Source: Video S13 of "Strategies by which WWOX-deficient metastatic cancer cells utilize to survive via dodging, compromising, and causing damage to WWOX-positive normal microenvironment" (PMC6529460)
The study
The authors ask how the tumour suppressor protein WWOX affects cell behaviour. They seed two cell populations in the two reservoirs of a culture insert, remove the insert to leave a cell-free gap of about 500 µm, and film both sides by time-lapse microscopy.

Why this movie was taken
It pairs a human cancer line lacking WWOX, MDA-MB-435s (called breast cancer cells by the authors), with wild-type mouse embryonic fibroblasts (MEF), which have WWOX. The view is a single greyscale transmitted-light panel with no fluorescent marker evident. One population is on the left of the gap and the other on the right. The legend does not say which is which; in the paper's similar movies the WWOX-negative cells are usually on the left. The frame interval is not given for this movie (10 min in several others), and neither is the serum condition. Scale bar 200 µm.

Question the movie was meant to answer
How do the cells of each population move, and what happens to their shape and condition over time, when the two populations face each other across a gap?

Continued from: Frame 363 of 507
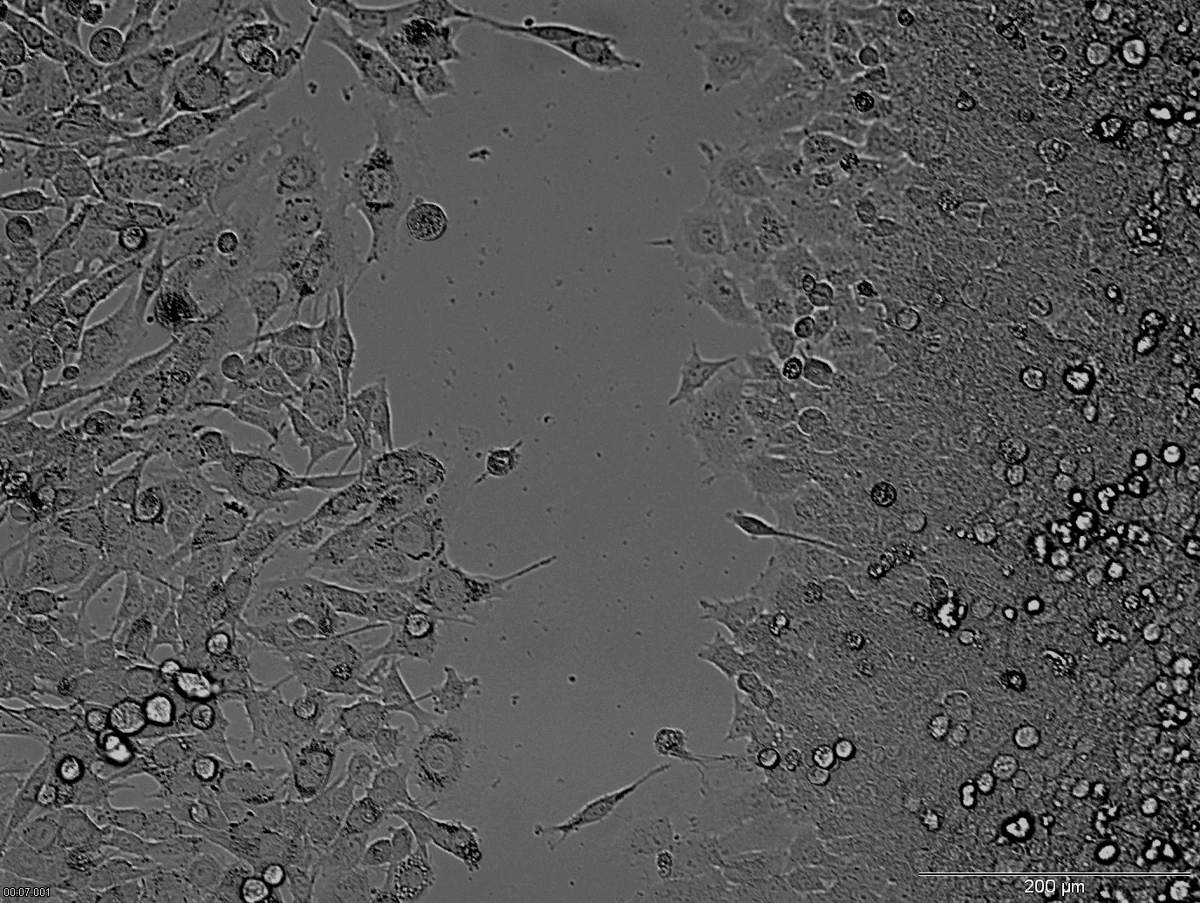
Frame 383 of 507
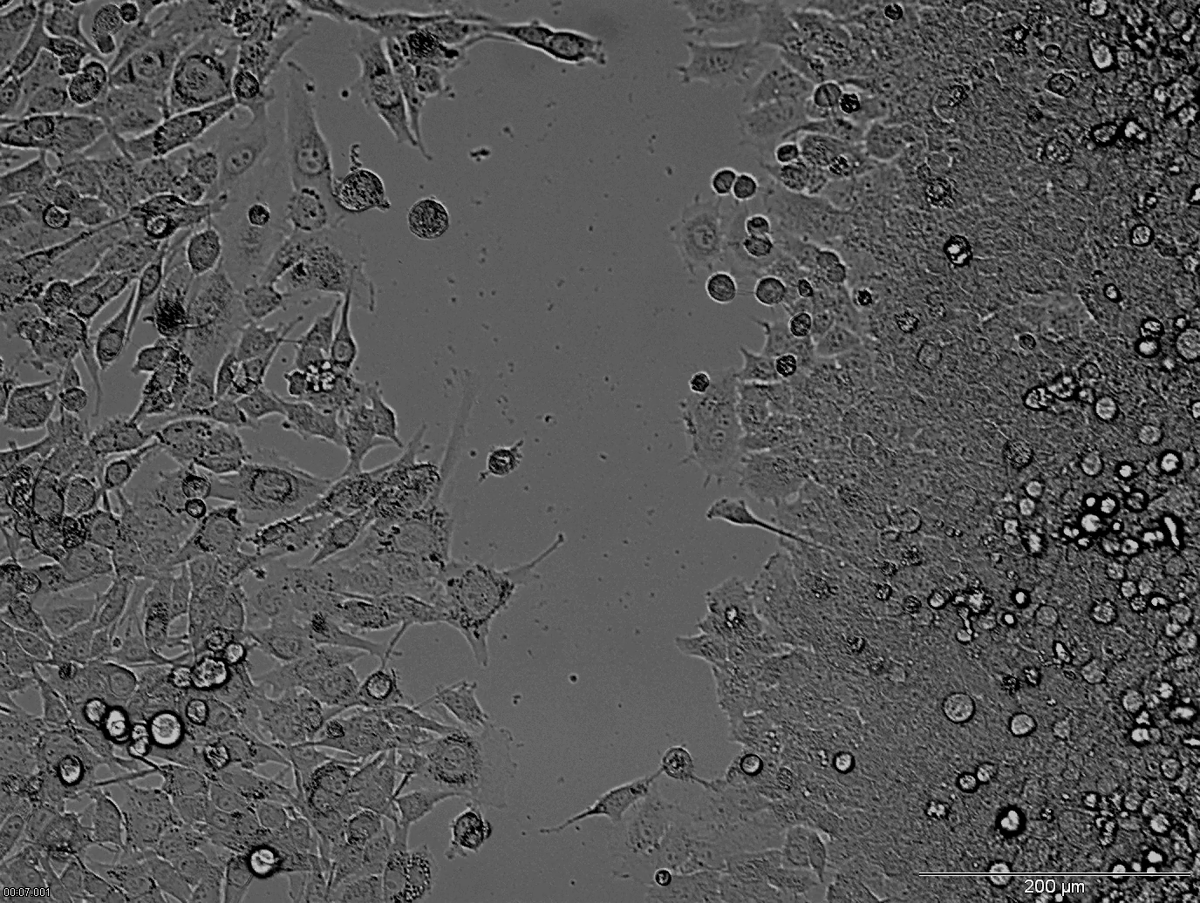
Edge cells on both sides round up, but they do so for different reasons: along the upper right front they are dividing, while others collapse without touching the opposite population. Several flat right edge cells withdraw into smooth spheres, and at least two split into touching pairs about four frames later, as in mitosis; two more are still round at the end. Division at the front adds cells to the sheet but briefly costs it its leading lamellae. Just below, the detached star-shaped right leader shrinks abruptly into a small dark body, with open gap in front of it, and does not respread, which suggests death. Because nothing touched it, the earlier collapse low in the gap need not have been caused by contact either.

On the left, a large upper edge cell stretches, then contracts into a knobbly ball with a beaded tail, much like the earlier collapse. Deeper, a large round cell turns lobed and then flattens again, so lobes there do not mean death. Another round cell suddenly forms a cluster of blebs; this suggests apoptosis, though blebbing can also accompany the end of mitosis.

Low in the gap, the surviving spindle re-extends to the still-rounded right cell, so it shows no lasting repulsion. Neither main front gains much, though the tailed right leader creeps forward and broadens.

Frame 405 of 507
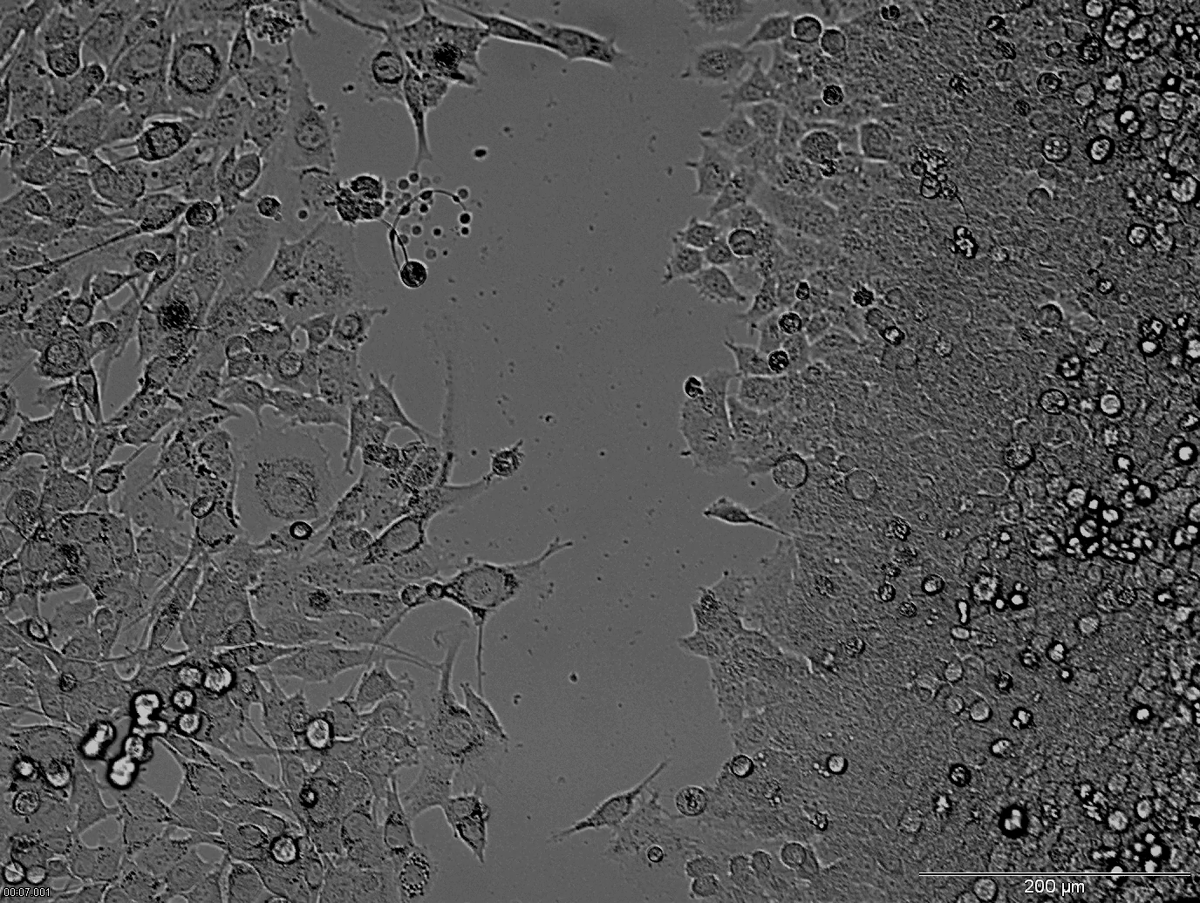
Two left cells now break up, clear evidence of death beyond contact with the right population. The smooth round escapee suddenly blebs into a cluster, then scatters into many small bodies, some strung on strands beside a compact remnant. This strongly suggests apoptosis, with actomyosin-driven blebbing and fragmentation. It had stayed round for more than 80 frames, whereas right edge cells divide within a few frames of rounding, so it was either arrested in mitosis or unable to reattach. The neighbouring knobbly cell fragments earlier and stays a tight cluster.

Rounding elsewhere ends in division or recovery. Along the upper right edge, the two remaining spheres split as well, and the daughters spread into several small, pointed cells. Inside the left population, a cell also rounds up and separates into two. A contracted lower left edge cell respreads. The deeper left blebbing cluster is replaced by intact-looking cells without obvious debris, weakening the earlier apoptosis reading.

Low in the gap, the round right cell shifts off the spindle's tip, still unspread, yet the spindle lies against a thin right cell and neither collapses. Contact is therefore not uniformly lethal or repulsive. The main fronts hardly advance.

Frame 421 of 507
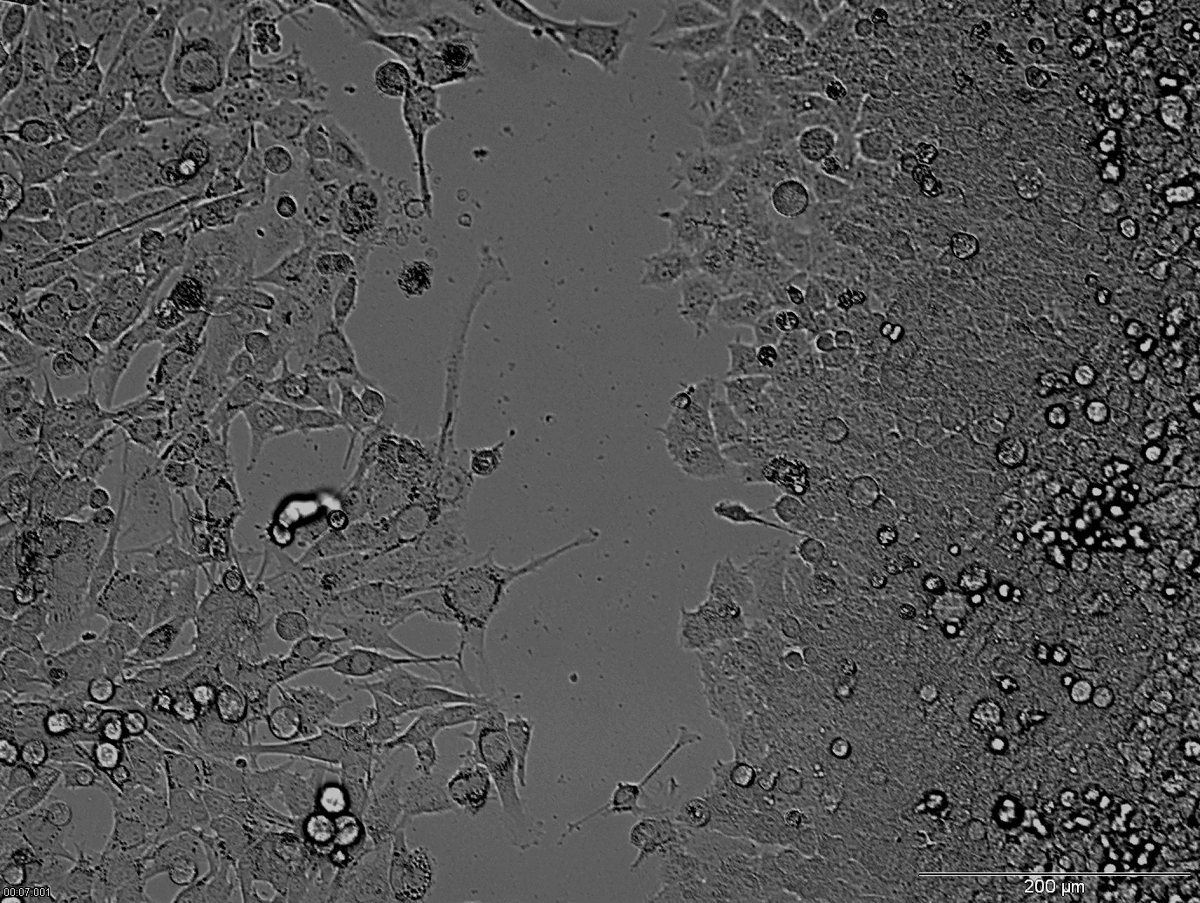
The right sheet resumes its advance along the upper half, gaining roughly 10–15 µm with pointed leaders still joined to the cells behind, while its lower half stalls. Left cells put actin growth into reach rather than travel. One edge cell lengthens a protrusion by about 50 µm, but parallel to its own front, and another stretches slightly farther toward the right as its rear process thins. The top spindle broadens into a fan close to a right leader without clear touching.

Low in the gap, the contacting spindle contracts to a small body on thin processes while the flat area beside it gives way to a rounded, granular cell, probably the thin right cell. Their earlier peaceful contact therefore looks short-lived, though neither is clearly dead.

The dead left escapee goes on decaying: its remnant becomes a dark, grainy ball, and its fragments stay where they lie but swell and fade into pale rings, as when apoptotic bodies that nothing engulfs lose membrane integrity. Inside the left population, a very large flat cell draws in as a space opens beside it. Then, within one frame, a bright, contorted mass appears in its place and shifts, so the cell has probably peeled off the substrate.

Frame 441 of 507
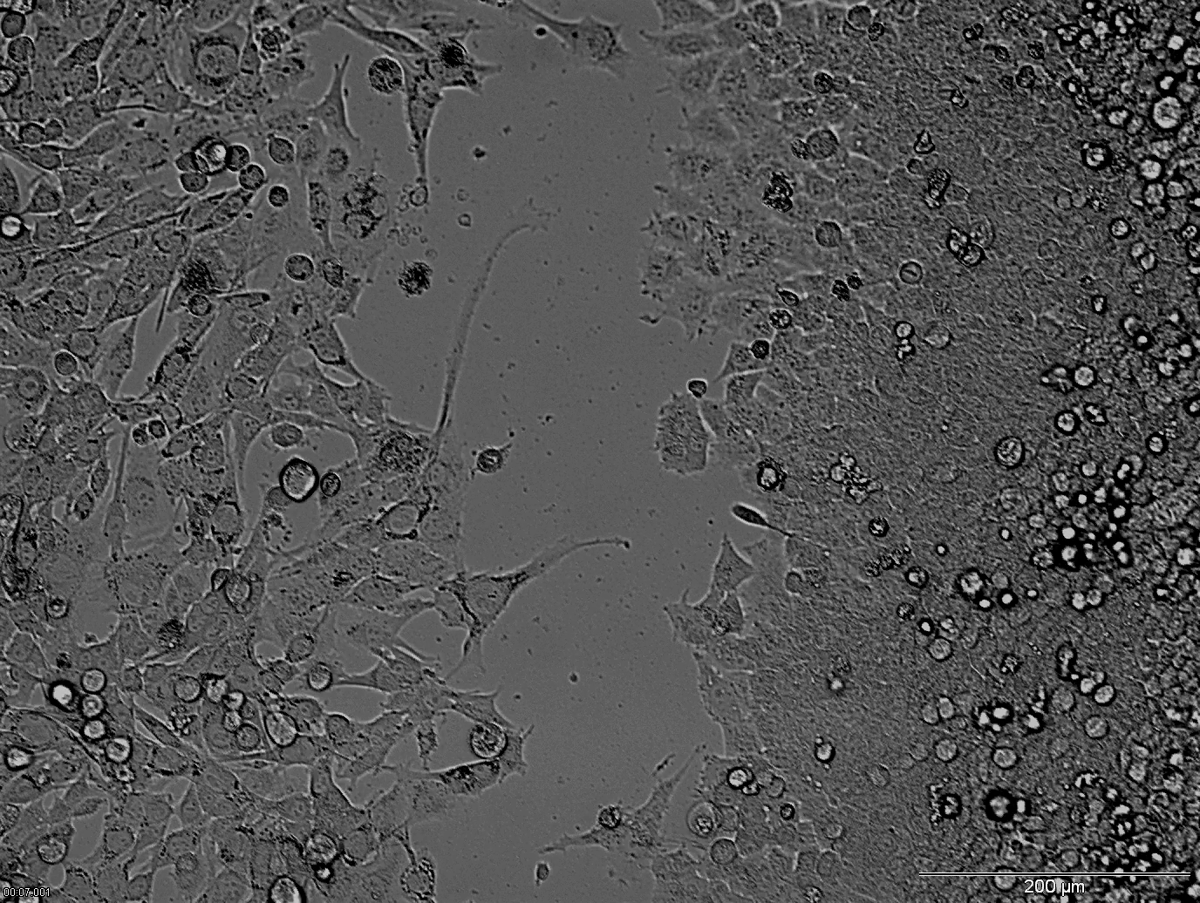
Low in the gap the right cell of the contacting pair recovers while the left one rounds up further. The granular right cell flattens again, puts out arms and becomes a broad, several-armed cell beside the right edge, so its contraction was neither death nor lasting repulsion. The left spindle keeps its thin processes at first, then loses them and ends as a small dark ball riding against the respread cell. Rounding before mitosis or failing adhesion would both look like this.

A lower left edge cell stretches a thin process deep into the gap, then snaps back within a few frames and partly rounds up. It leaves behind a small body, probably a torn-off piece of its tip where adhesion outlasted the membrane. Two other left protrusions lengthen by roughly 20–40 µm while their cell bodies stay put.

Inside the left population, the bright mass in place of the large flat cell resolves into a single granular sphere trailing a beaded tail that still ties it to the substrate: a detaching cell held by its last adhesions.

The right sheet gains only about 10–15 µm in places, and its tailed leader draws back. The top fan remains close to a right leader without clear contact.

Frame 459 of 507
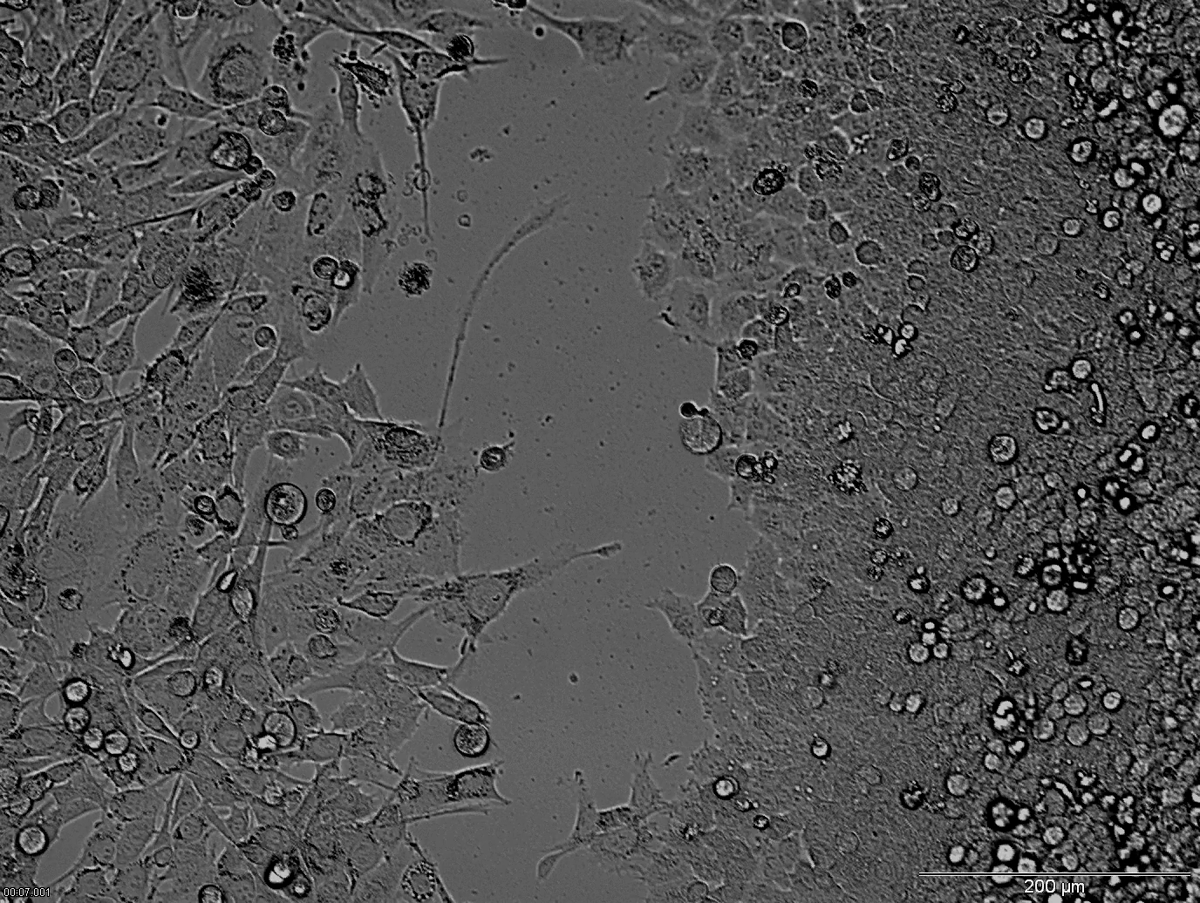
Cells on both sides continue to lose their hold at the edges, so neither population gains much ground. On the right, the broad flat leader facing open substrate draws in its lamella within about four frames and becomes a large smooth sphere that stays round and does not divide. The dark tailed leader recoils along its own tail onto the sheet, about 50 µm in four frames, as expected when the front lets go under rear tension. Late on, a pointed leader lower down also gives way to a round cell. None of these touches a left cell, so rounding here could be mitotic or failed adhesion. The upper right sheet creeps forward by 10 µm at most.

On the left, the smooth round cell near the top seems to turn knobbly and shrink, possibly another death away from contact. The long protrusions persist while their cell bodies barely move, so their adhesions hold without generating net travel.

Low in the gap, the dark ball riding on the respread right cell becomes two bodies, which then flatten along that cell's edge. This is probably division of the left spindle, though break-up is not excluded; its many-armed neighbour stays spread. The top fan now seems to touch a right leader. Neither contact triggers obvious collapse, which further weakens the idea that contact itself kills or repels.

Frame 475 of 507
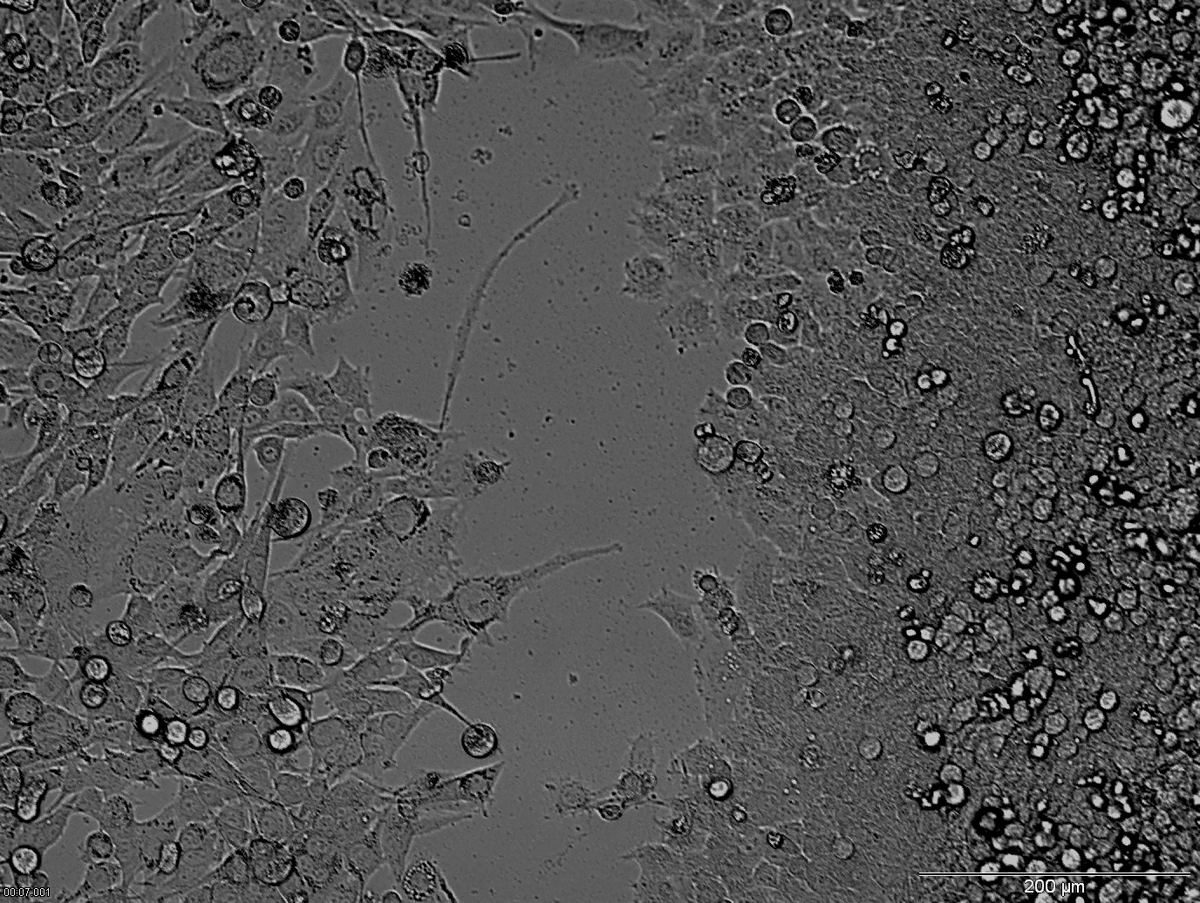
Edge cells keep switching between spread and rounded states, so holding on to the substrate still limits both populations. Low in the gap, the many-armed right cell draws in its long arms, leaving a round body with a small bleb, a separate thin granular cell and a compact body hung on a taut process to the right sheet, with a beaded trail of retraction remnants. Contact there is again unstable, but cells here have contracted and respread before, so this is not clear death. The top fan stays beside the right leader without collapsing.

On the left, a large round interior cell abruptly turns angular and then rounds up again without dividing, probably a failed respreading or a cortical contraction. A small dark edge cell flattens again, while a lower round cell ends up on a thin tether as its neighbour pulls back. The longest protrusion gains only about 10 µm and narrows.

The upper right sheet creeps forward by 10 µm at most. Below, neighbouring edge cells round up in a row, and by the end smaller bodies with ruffled fringes lie in their place, more like cells respreading after division than dying cells. The large sphere neither divides nor clearly respreads; it has now been round far longer than the dividing edge cells were.

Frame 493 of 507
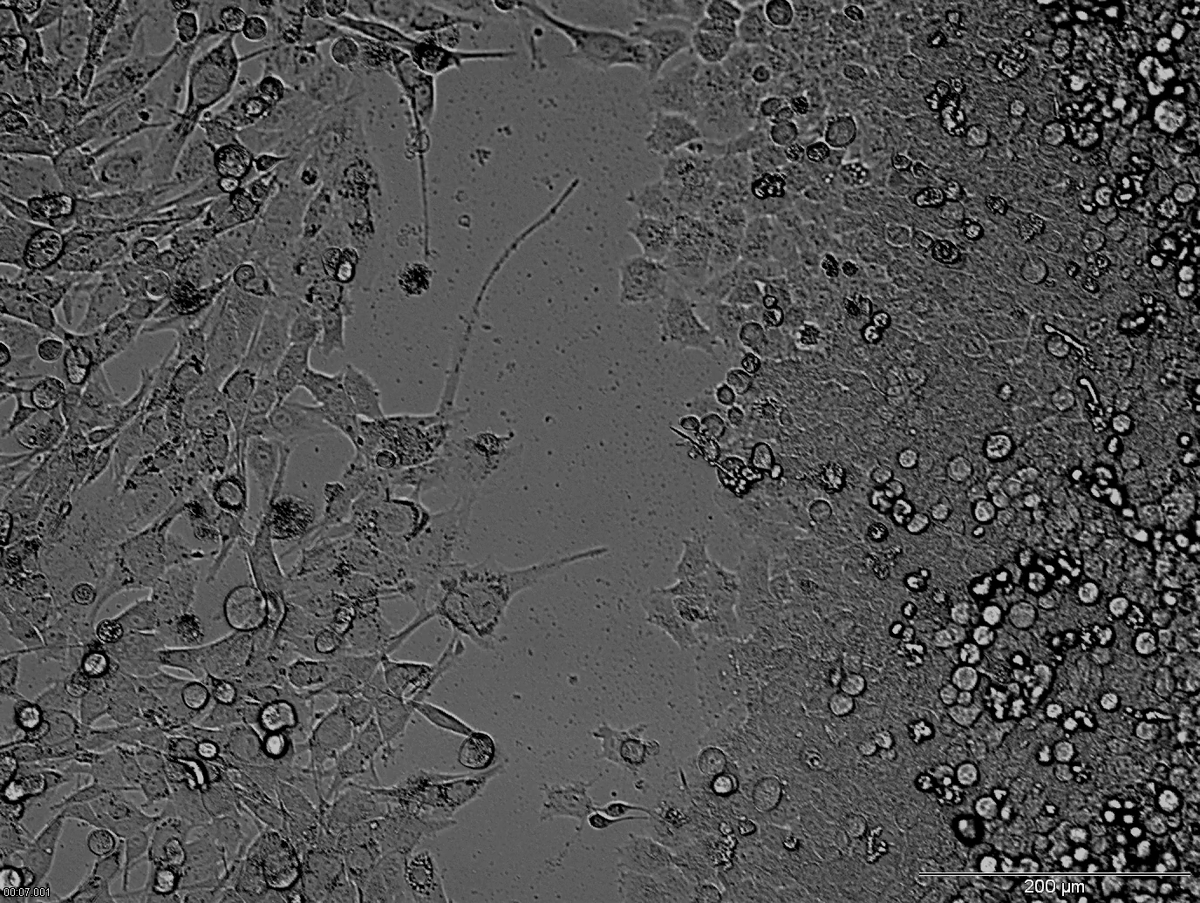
Death now claims a right cell that faces open substrate, while nearby edge cells recover. The large sphere stays smooth at first, then abruptly blebs into a cluster and shrinks to a dark, ragged clump with small pieces beside it. It had been round for more than 35 frames without dividing. This resembles the left escapee's end, prolonged rounding and then apoptotic-looking break-up, and it too happens without contact with the other population.

Just below, the small fringed edge cells finish spreading into flat, star-shaped cells. Deeper in the right sheet, bright round cells increase sharply and cluster, far more than on the left. They are probably shed or dying from crowding or stress, with dividing cells among them.

On the left, the interior cell that failed to respread quickly becomes a dark, grainy ball, probably dead. A large clear sphere swells nearby; its cause is uncertain. Low in the gap, two small tailed bodies hang side by side, tethered to the right sheet; they may be the products of the left spindle. A flat granular cell and a rounded cell with a thin fringe lie apart from them. The top fan and right leader remain in contact and spread. The left front does not advance, and the right gains about 10 µm at most.

